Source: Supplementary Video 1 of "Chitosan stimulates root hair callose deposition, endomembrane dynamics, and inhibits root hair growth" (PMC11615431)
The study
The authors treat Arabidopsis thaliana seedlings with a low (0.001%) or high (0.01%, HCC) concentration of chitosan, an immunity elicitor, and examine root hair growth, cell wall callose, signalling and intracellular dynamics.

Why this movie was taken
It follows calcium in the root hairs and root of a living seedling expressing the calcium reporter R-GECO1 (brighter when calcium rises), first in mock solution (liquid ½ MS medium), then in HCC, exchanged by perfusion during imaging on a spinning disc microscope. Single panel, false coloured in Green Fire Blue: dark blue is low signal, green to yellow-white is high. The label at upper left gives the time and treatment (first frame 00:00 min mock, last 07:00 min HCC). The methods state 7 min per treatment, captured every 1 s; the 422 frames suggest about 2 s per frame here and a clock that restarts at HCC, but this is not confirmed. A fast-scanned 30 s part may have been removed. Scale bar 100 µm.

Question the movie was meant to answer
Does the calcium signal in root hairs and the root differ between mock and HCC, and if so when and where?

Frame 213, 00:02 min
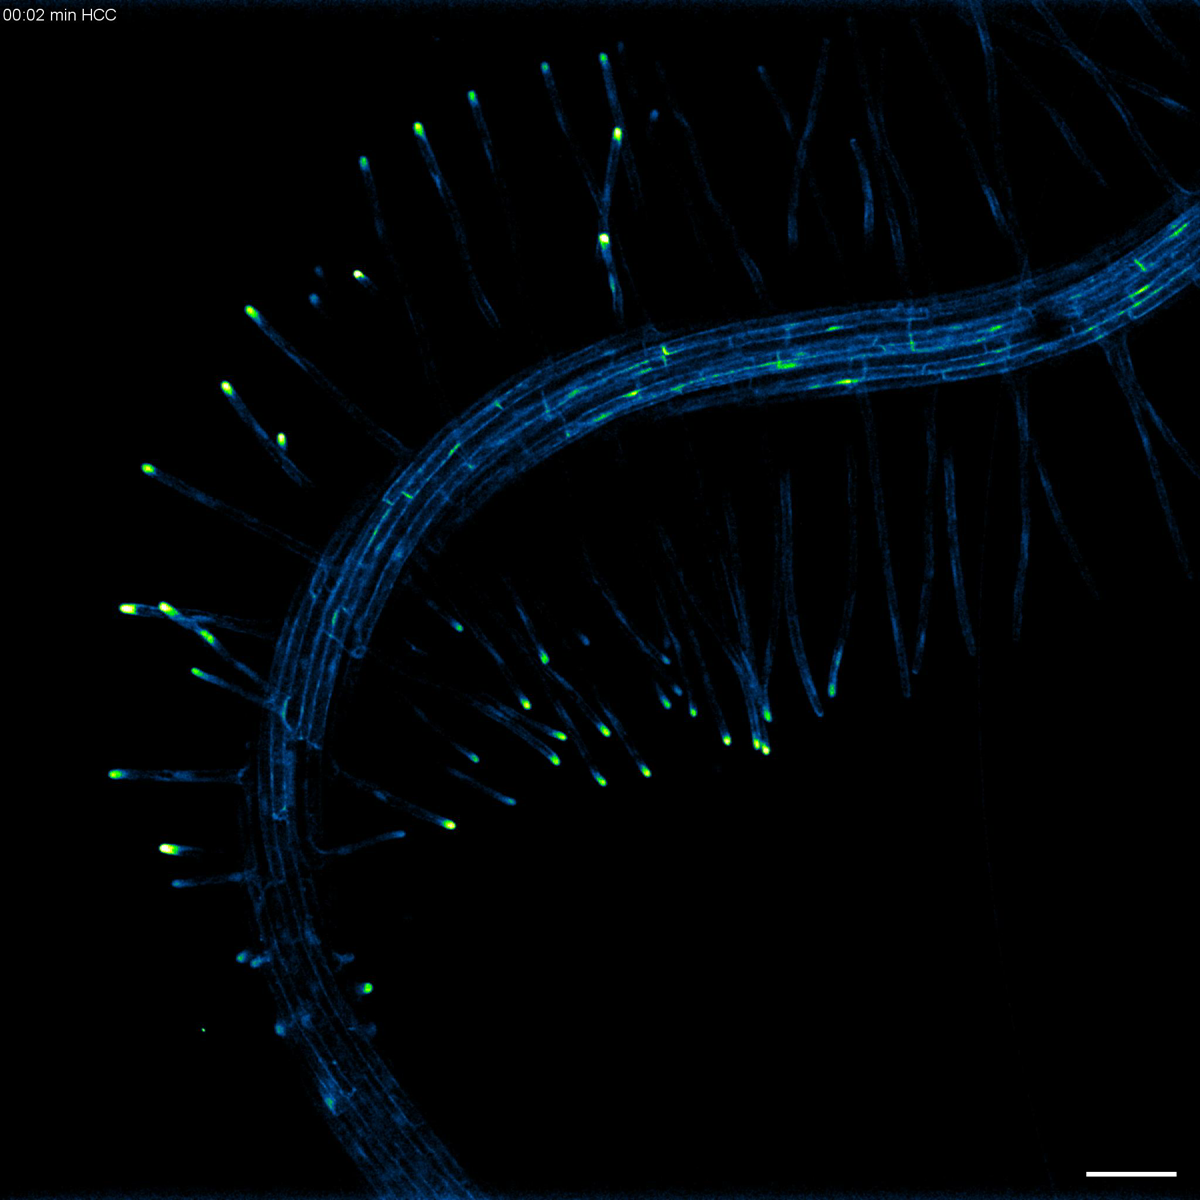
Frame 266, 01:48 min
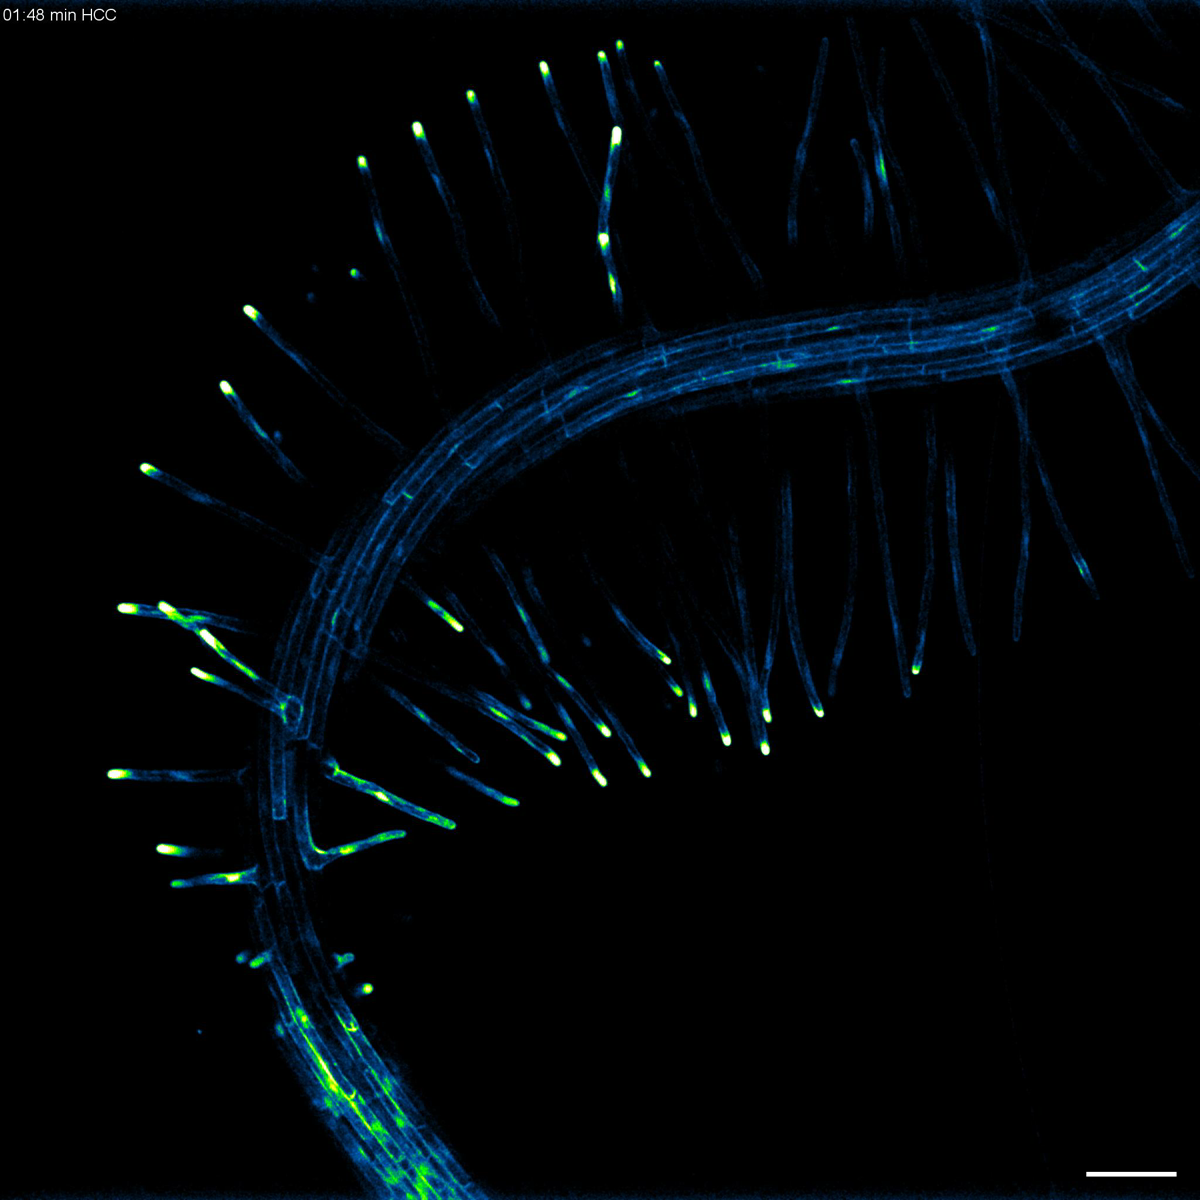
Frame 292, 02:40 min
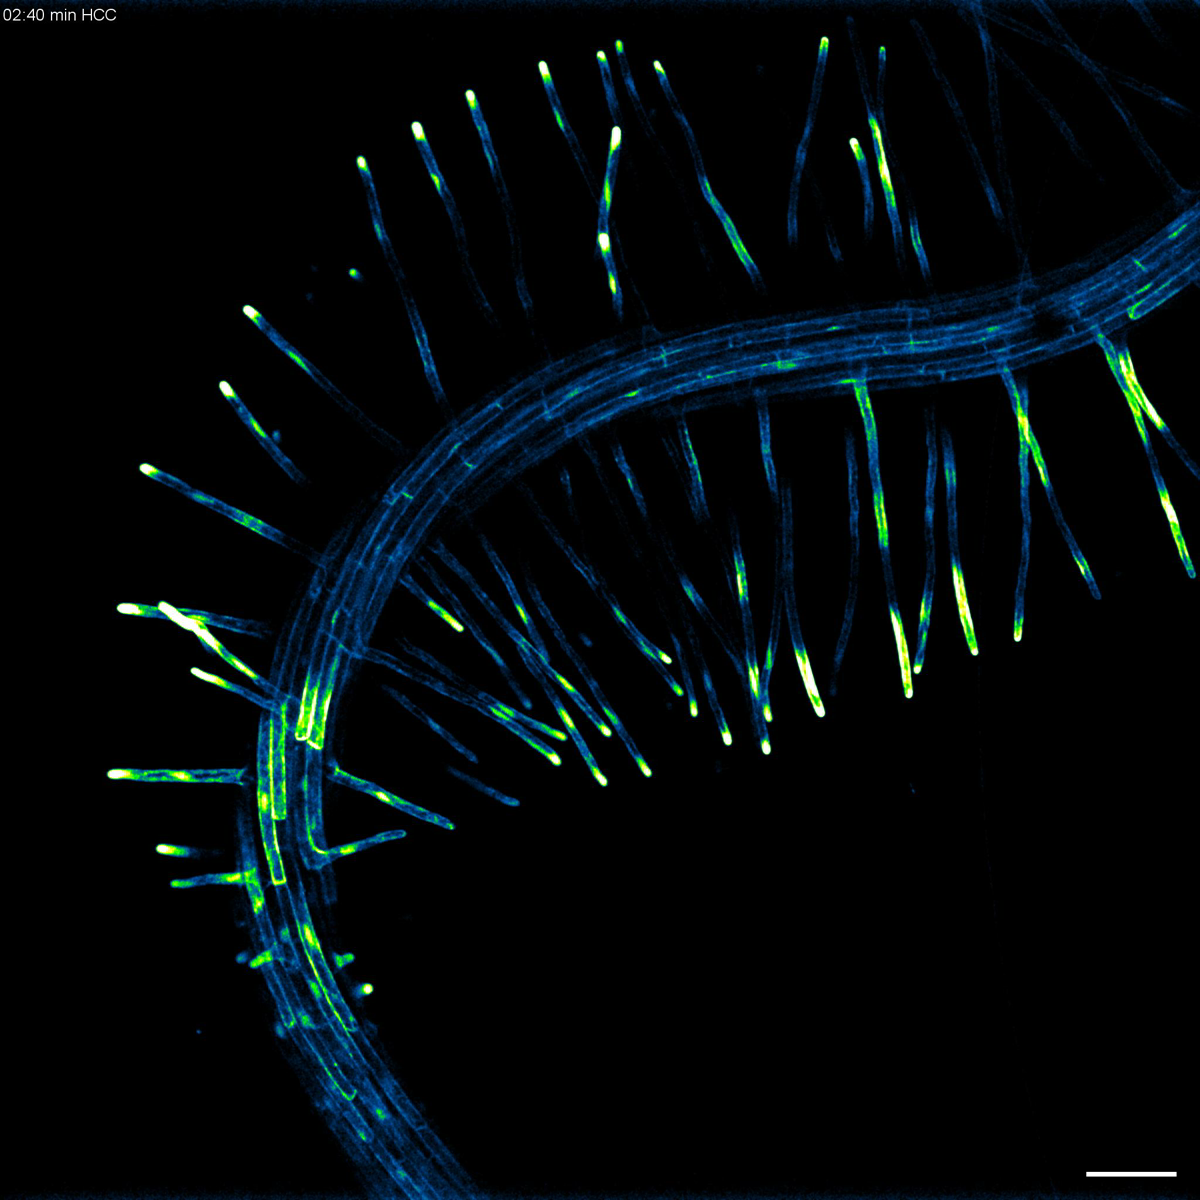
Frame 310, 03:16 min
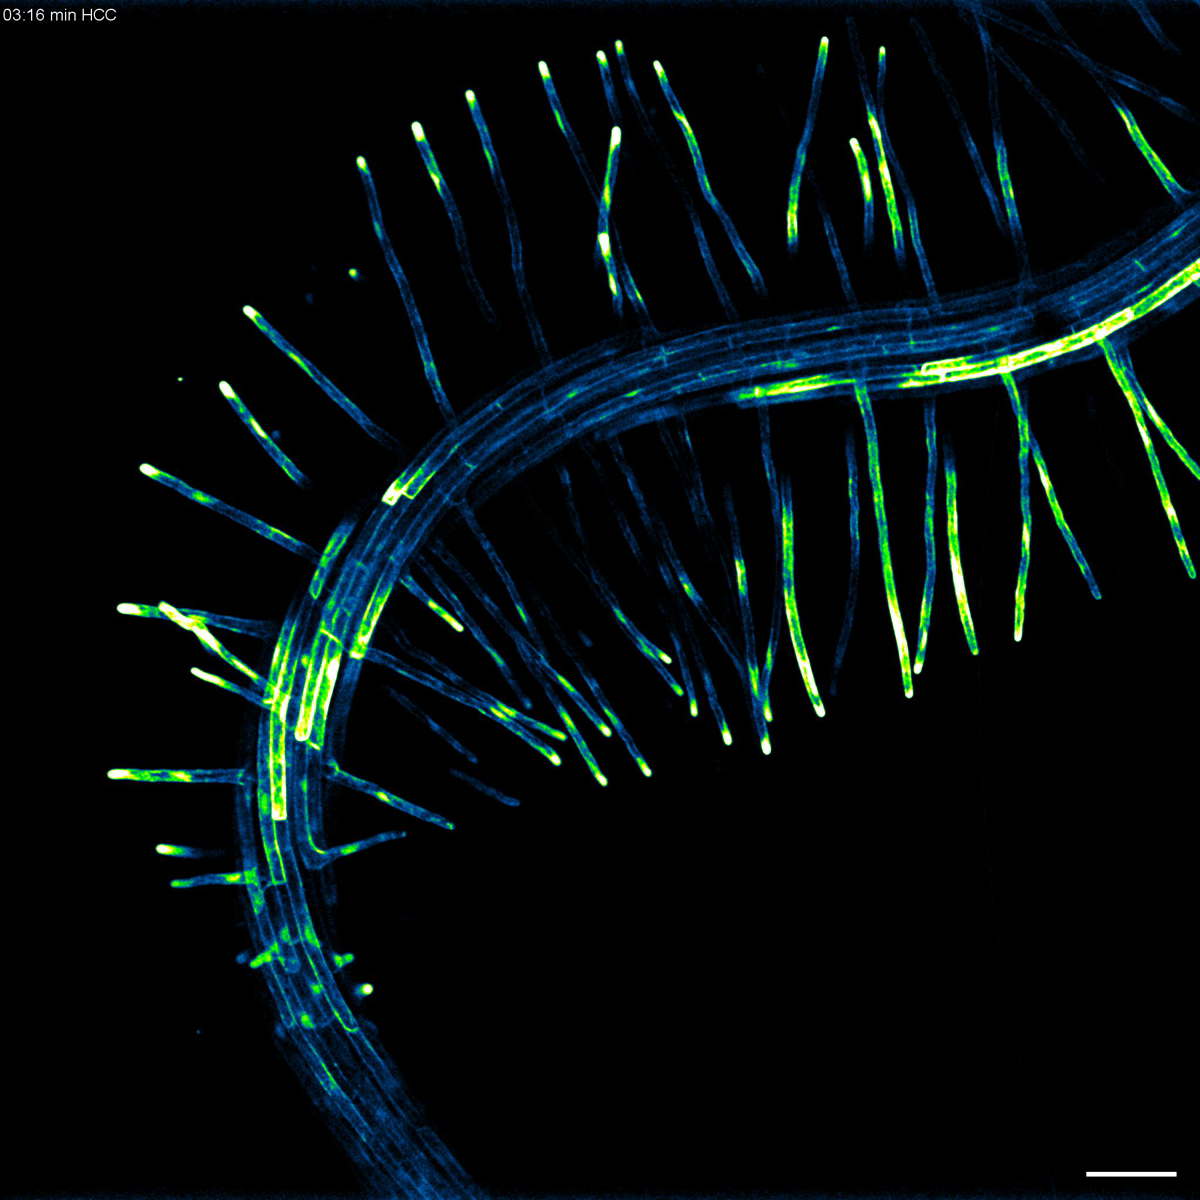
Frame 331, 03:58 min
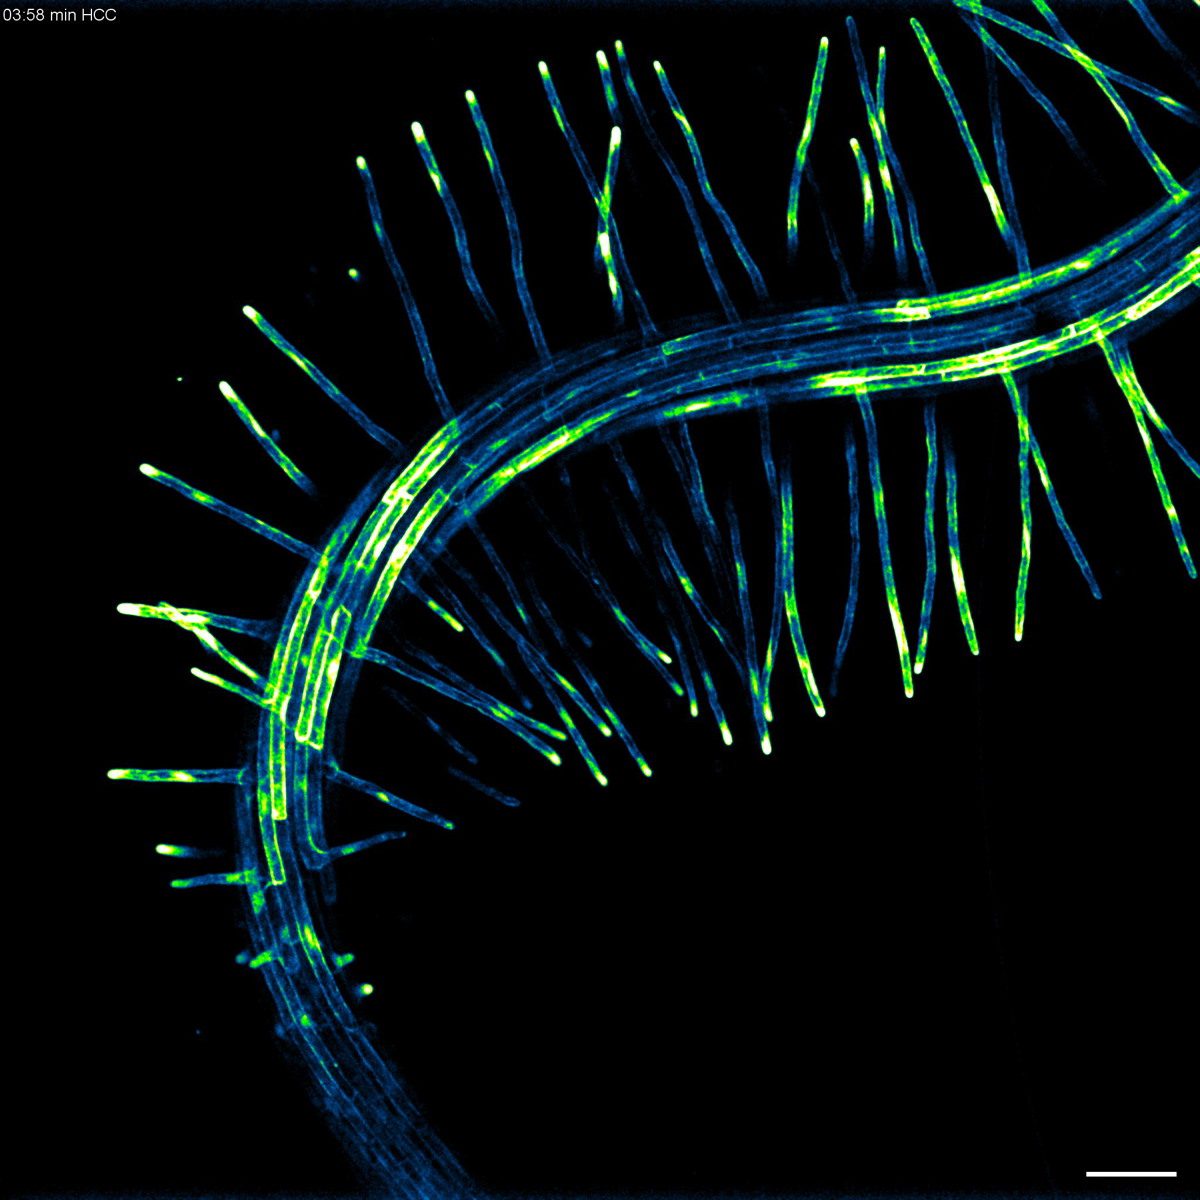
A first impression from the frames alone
Tip calcium pulses fuse into a steady cap as growth stops. In mock, each tip pulses about every half minute while it advances. Mostly between 00:45 and 01:25 HCC (frames 235-255) the pulses merge into bright steady caps, and nearly all tips have stopped by 01:40. Arrest here comes with high, non-cycling tip calcium rather than loss of the gradient. In growing hairs calcium is known to help direct secretion and actin. Inference: growth needs calcium to fall between pulses, or sustained calcium stalls actin and vesicle delivery. The order of the two events within each hair is not resolved.

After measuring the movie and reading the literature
Chitosan merges root hair tip calcium pulses
About fifty seconds after strong chitosan is labelled as on, the rhythmic calcium pulses at 24 of 27 tracked root hair tips merge into a bright signal and most hairs stop lengthening, but this one movie cannot show which causes which.

First, what could not be tested: there is no second movie, no solvent-matched exchange, no unclipped raw data and no independent measure of tip position. The causal part of the finding is therefore undecided.

A growing root hair extends at its tip, where calcium rises and falls rhythmically. In this one root I followed 27 in-focus growing hairs. In mock medium they pulsed every 27 s (median). In 24 of 27, pulsing then fell below the quietest mock window of the same hair, at a median of 52 s after the HCC label began. In 23 of 27, advance over the following 20-100 s was below the 5th percentile of the hair's own mock record. So the merging and the arrest are both visible, in the same minute.

"Steady cap" needs narrowing. Counting raw white pixels shows that 19 of 27 tips are clipped after merging, more than my first measure suggested. Among the eight unclipped tips, pulses merge in six, but only two do so near their own mock peak level, and only four of the eight stay bright to the end. Five of all 27 later fell below their mock troughs. About eight further faint tips faded rather than brightened, perhaps through focus.

The reader inferred that growth needs calcium to fall between pulses, or that sustained calcium stalls actin and secretion. The evidence is mixed. Apparent stops precede merging in 14 hairs, coincide in five and follow in eight; hairs 2, 12, 55 and 65 kept apparent advance after merging. Slowing before merging was seen in 10 of 13 less-clipped hairs (p=0.003) but in only 13 of all 21 usable hairs (p=0.39), and solution exchange moves hairs by similar distances. Neither order is established. The paper reports no early actin change in HCC, and pollen tubes can grow with high, non-cycling calcium. The root also dims by about 30% as HCC arrives; pH, focus and resting calcium cannot be separated here.

The paper already reports constitutive pulses, tip-first HCC peaks within 1-2 min, affected oscillations and immediate growth cessation, and Figure 4e plots one such hair. What remains is the hair-by-hair count and time. Figure 4c averages return near baseline by 7 min, whereas most tips here stay high, so this root may be unusual. A shared upstream effect of HCC on tip calcium and growth fits best (about 60%, inferred). This is a real but largely reported result. A ratiometric reporter with simultaneous bright-field tracking and a matched exchange would settle the order.

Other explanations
1. First reader's: lost calcium troughs stall secretion or actin and stop growth. FOR: close timing. AGAINST: 14 of 27 apparent stops precede merging by 5 frames or more, 8 follow it; four hairs advance after it; paper sees no early actin change in HCC. About 13%.

2. Growth slows first, calcium follows. FOR: in the 13 less-clipped hairs with a usable window, 10 were slower before merging than in mock windows ending at a matched pulse rise (0.33 against 0.78 um/min, p=0.003). AGAINST: in all 21 usable hairs only 13 were slower, p=0.39; restricted to windows starting after the exchange flicker, 5 of 5 less-clipped (p=0.06) but 7 of 9 overall (p=0.43). About 12%.

3. Clipping or reporter saturation hides continuing pulses. FOR: 19 of 27 tips clip. AGAINST: 6 of 8 unclipped tips merge; only 2 of those at mock peak level, so reporter saturation stays open for the rest. About 8% as the main cause.

4. Acid, flow or focus. FOR: stele and older root dim by about 27-33% from frames 219-240. AGAINST: focus or dimming would not raise tips; authors report no acetic acid effect, but for treatment assays, not specifically calcium. About 7%.

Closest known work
NEAREST: PMC11615431 (source; opened). Same movie: tip calcium peak, altered oscillations and arrest. Left as new: only the count (24 of 27), the per-hair time (median 0:52) and the unresolved order.

PMC5853864 (opened, passages): Arabidopsis pollen tubes grow steadily with high, non-oscillating calcium and show large spikes on arrest; the opposite pairing, in another cell type.

PMC2923527 (opened, passages): an actin drug raises calcium for 4-6 min and abolishes the gradient in Arabidopsis root hairs; different agent, no pulse analysis.

PMC9359386 (opened, passages): review of root hair calcium gradients, oscillations and CNGC mutants.

PMC5371762 (opened, one passage): cyanide-inhibited lily pollen tubes have a lower calcium gradient; contrasting direction.

PMC11733299 (abstract only): CNGC5/6/9 and root hair tip calcium.

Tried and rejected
Threshold edge: moves with brightness; replaced by steepest-slope edge.
My first 'unsaturated' group (16 hairs) was defined on the width-averaged profile; raw pixels show 8 of the 16 still clip, so the claim based on it was narrowed.
Slowing before merging: significant only in the less-clipped group, not overall.
Per-hair order: stop minus merging ranges from -53 to +35 frames, confounded by exchange shifts.
A front of merging across the field: no correlation with x or y (p=0.40, 0.47).
Whole-frame drift as the source of apparent growth: registration near zero apart from the flicker.
Growth phase within mock pulses: not attempted, under one pixel per cycle.

